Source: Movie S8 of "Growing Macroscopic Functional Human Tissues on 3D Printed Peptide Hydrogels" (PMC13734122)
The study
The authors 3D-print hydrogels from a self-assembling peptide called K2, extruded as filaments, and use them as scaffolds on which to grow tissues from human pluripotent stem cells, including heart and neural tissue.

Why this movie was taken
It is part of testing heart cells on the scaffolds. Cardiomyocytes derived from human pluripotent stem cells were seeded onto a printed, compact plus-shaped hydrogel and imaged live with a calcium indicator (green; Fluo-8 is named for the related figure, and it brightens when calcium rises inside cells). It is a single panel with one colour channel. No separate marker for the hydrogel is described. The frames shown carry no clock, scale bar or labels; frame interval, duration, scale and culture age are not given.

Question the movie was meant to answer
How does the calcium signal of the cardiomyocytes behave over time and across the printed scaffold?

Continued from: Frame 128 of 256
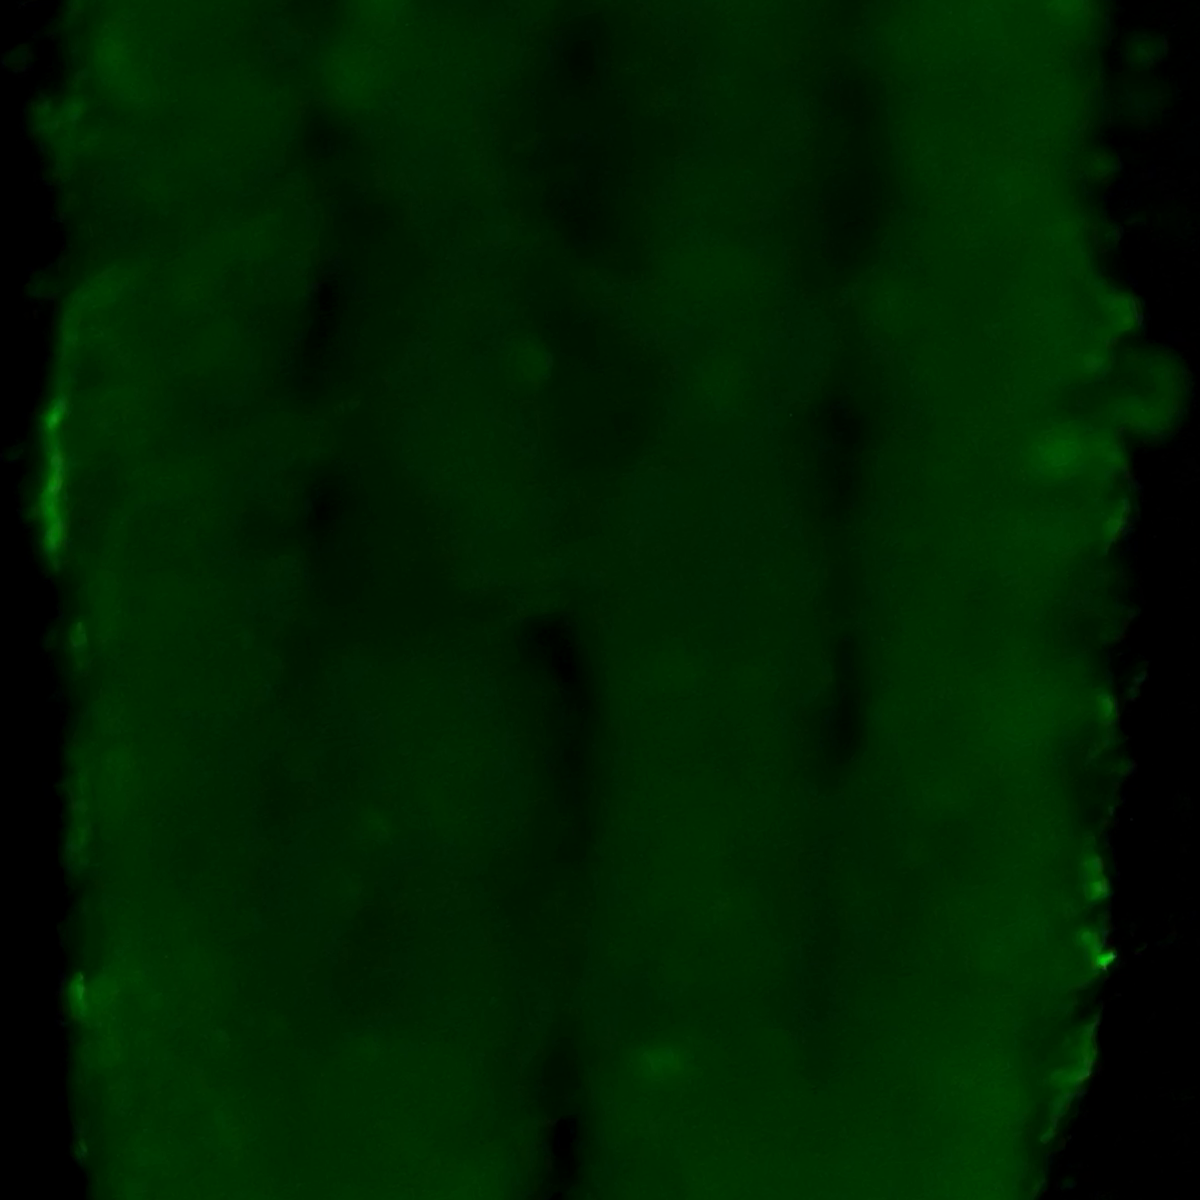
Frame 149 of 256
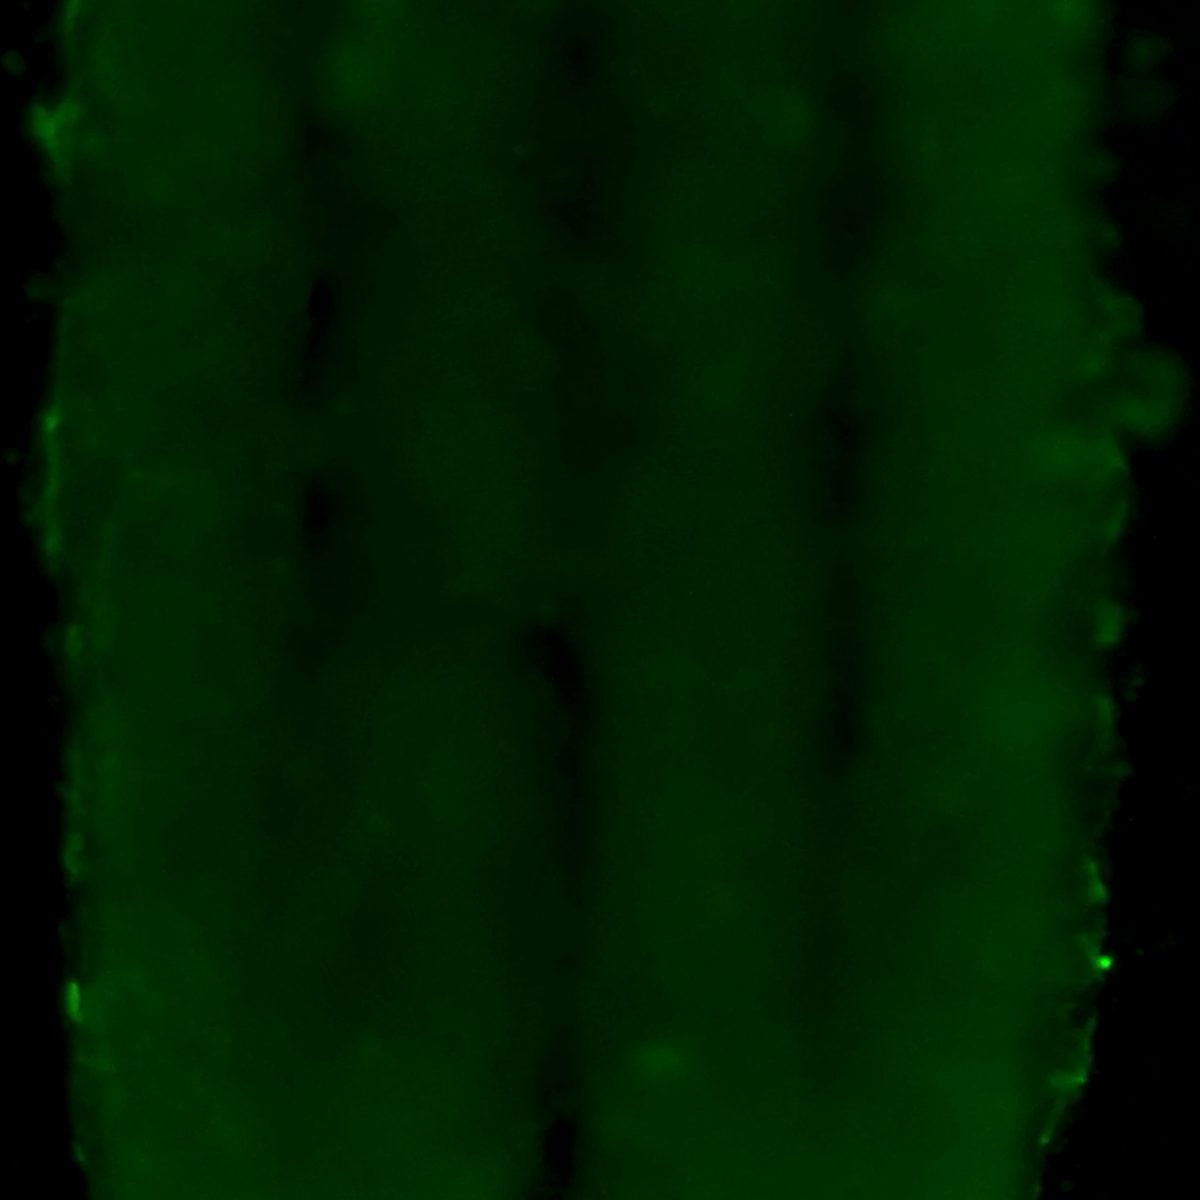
The third print-wide beat ends, with calcium falling and the gel relaxing as before. The filaments and opposite margin peak at about frames 130 to 135, drop by 138 and are close to rest by 149. The first strip starts to fall by 135 and keeps falling. The strip's edge and the neighbouring seam were furthest displaced at 130 to 135, then moved back by 138 and 143, following the print-wide calcium. A third repeat of calcium then movement supports contraction and recoil.

The clump further along the strip's margin brightens by frame 149, when everything else is near rest. Its rises near frames 34, 90 and 147 are about 56 frames apart, against about 49 for the strip, so its delay behind the strip has grown from about 16 to about 30 frames. A steady drift of this kind favours a separate, slower pacemaker over weakening conduction from the strip; late conduction from the print-wide beat, 8 to 19 frames earlier, remains possible.

The branched cell just inside the opposite margin has faded, so its rise was a transient, not a lasting elevation.

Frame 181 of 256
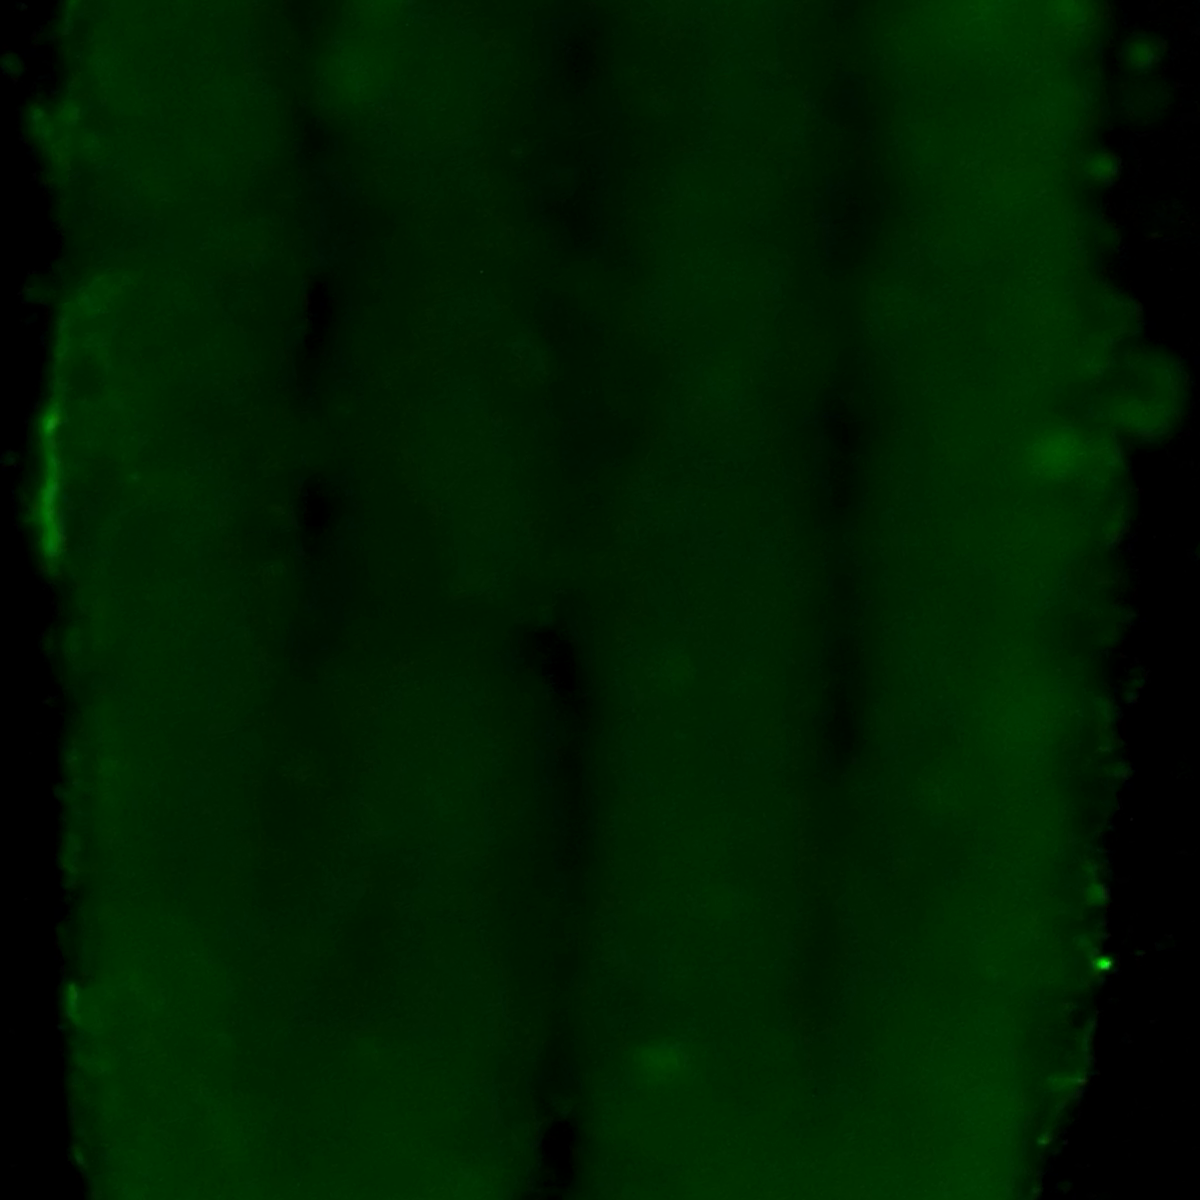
The first strip has fired its fourth beat on time. Its calcium was low at frame 159, had risen steeply by 167, about 47 to 50 frames after the last upstroke, and held through about 176 before easing by 181. Four evenly spaced beats make a stable local pacemaker the likeliest source.

The rest of the print has not followed. All four filaments and the opposite margin are still at rest in frame 181, at least 14 frames after the strip was up, although the earlier lags were about seven to 12. Conduction from the strip may have slowed or failed, or two independent pacemakers may be drifting apart. No edge or seam has moved during this time, so the strip's own calcium still produces no visible pull.

Two single cells kept their own time. The branched cell just inside the opposite margin and a round cell further along that margin both brightened at about frames 159 to 167, some 55 to 60 frames after their last rises. The clump cleared its calcium by about 170.

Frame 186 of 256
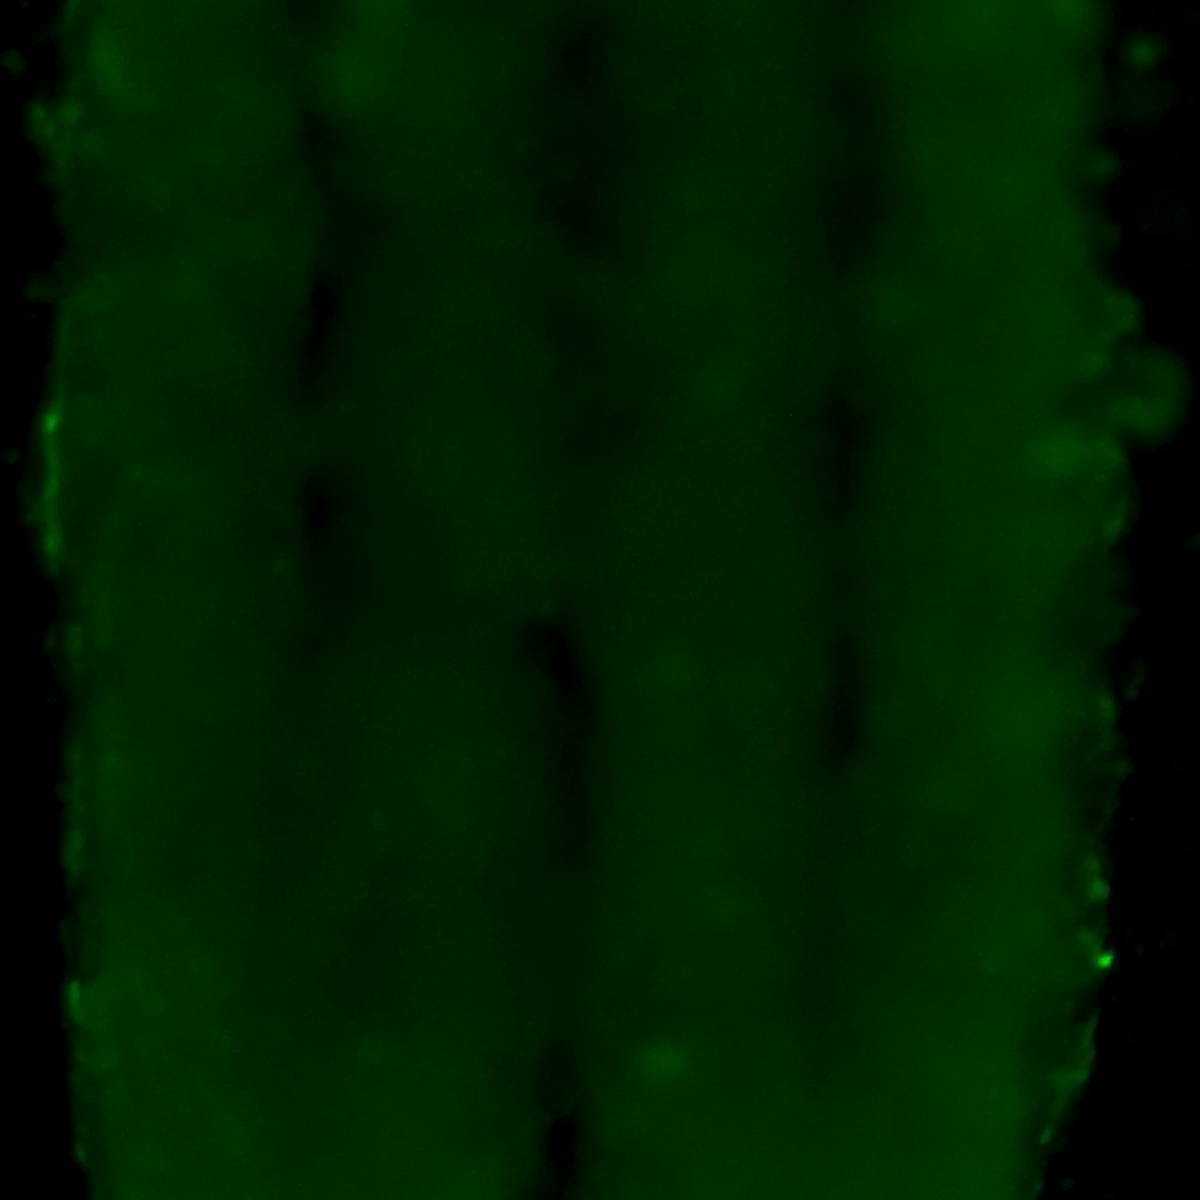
The fourth print-wide beat is just beginning as the first strip clears its own. At frame 186 all four filaments have gained about 3 to 4% over frame 183, and the clusters along the opposite margin and small groups along the strip's own margin brighten modestly with them. The rise is again shared by inner and outer filaments, which focus change at a single margin would not produce. It begins about 20 frames after the strip's upstroke, roughly twice the earlier lag, so the strip is not driving the print at a fixed delay; slower conduction or a drifting independent pacemaker both fit.

The strip's edge cells dim and the active band thins steadily from 181 to 186, so removal by SERCA and the sodium-calcium exchanger outpaces release there. The branched cell just inside the opposite margin fades as well, out of step with its surroundings.

The edges and seams have shifted by very little, consistent with contraction following calcium, but too early to establish it.

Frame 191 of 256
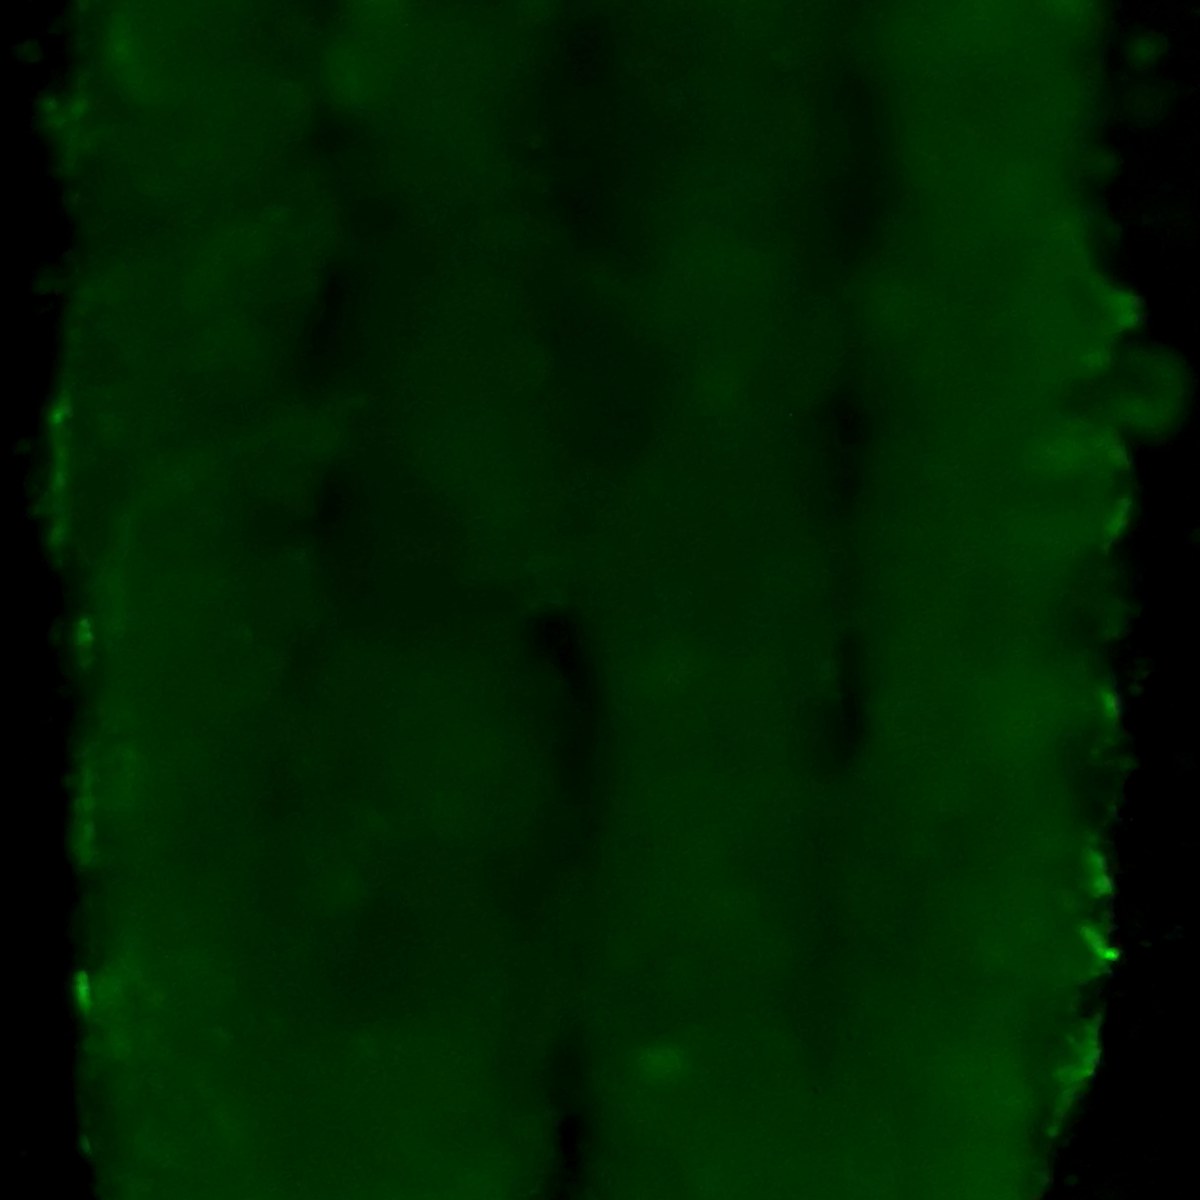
The fourth print-wide beat is now clear. By frame 191 all four filaments have gained 11 to 12%, as in earlier beats, and the opposite margin's clusters and the small groups along the strip's own margin are bright with them. Its amplitude is unchanged, so the delay did not cost it recruited cells. The interval since the last print-wide beat has stretched to about 60 frames, from 54 and 48, while the first strip kept to 47 to 50; its lag behind the strip is now about 25 frames. Slower conduction or an independent, less regular pacemaker both still fit. The strip itself continues clearing calcium and breaks into fainter patches.

The strip's edge and neighbouring seam are now drawn inward by about 1% of the print's width while the strip's own calcium is falling, and they had not moved in the 20 frames when the strip was active alone. The wider network therefore supplies most of the visible pull. The lower opposite margin shifts outward at the same time, which suggests the gel is sheared or tilted rather than squeezed evenly.

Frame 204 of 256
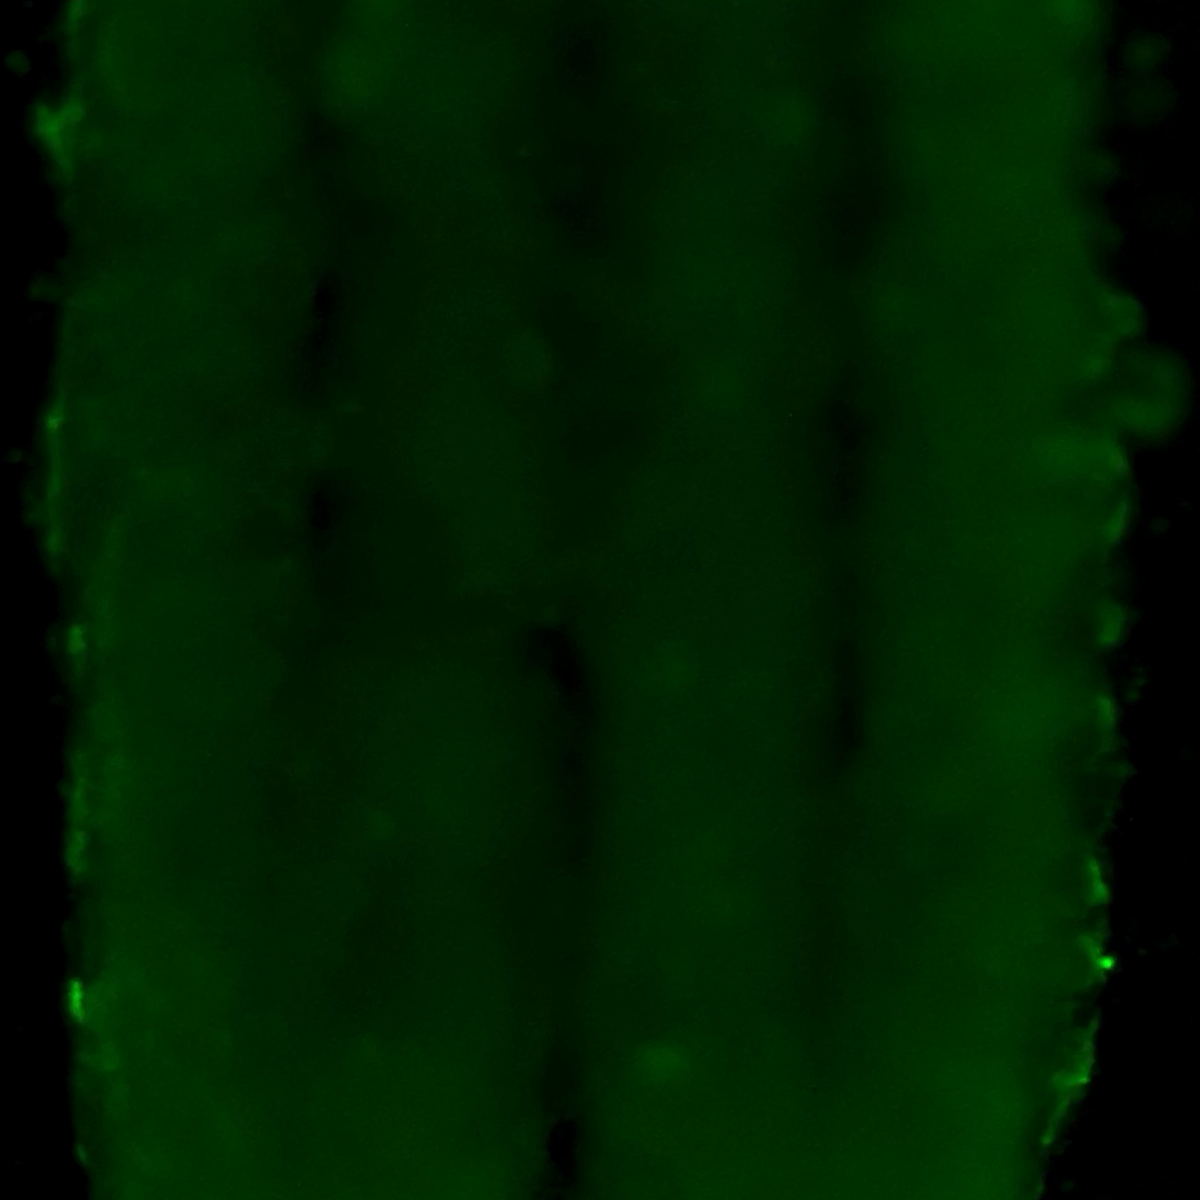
The print-wide beat decays and the gel relaxes, while the clump further along the strip's margin fires late. Calcium on the filaments falls step by step from about frame 196, and about a third of its gain remains at 204, as expected when reuptake and extrusion outpace release. The strip stays dim.

The gel relaxes with it, gradually. The strip's edge and neighbouring seam are furthest displaced at about frame 196, have begun to return by 199 and keep about a third of their shift at 204, with the opposite margin returning too. Recoil in parallel with falling calcium is what a contracted, elastic print should show.

The clump brightens between 199 and 204, some 38 frames after the strip's upstroke. Its rises near frames 34, 90, 147 and 202 are 55 to 57 apart, against 47 to 50 for the strip and a less even 48 to 60 for the print. That regularity favours its own pacemaker. It brightened at this same phase of recoil in earlier beats too, so movement or refocusing may add to its signal, though it then stays bright after the print is still.

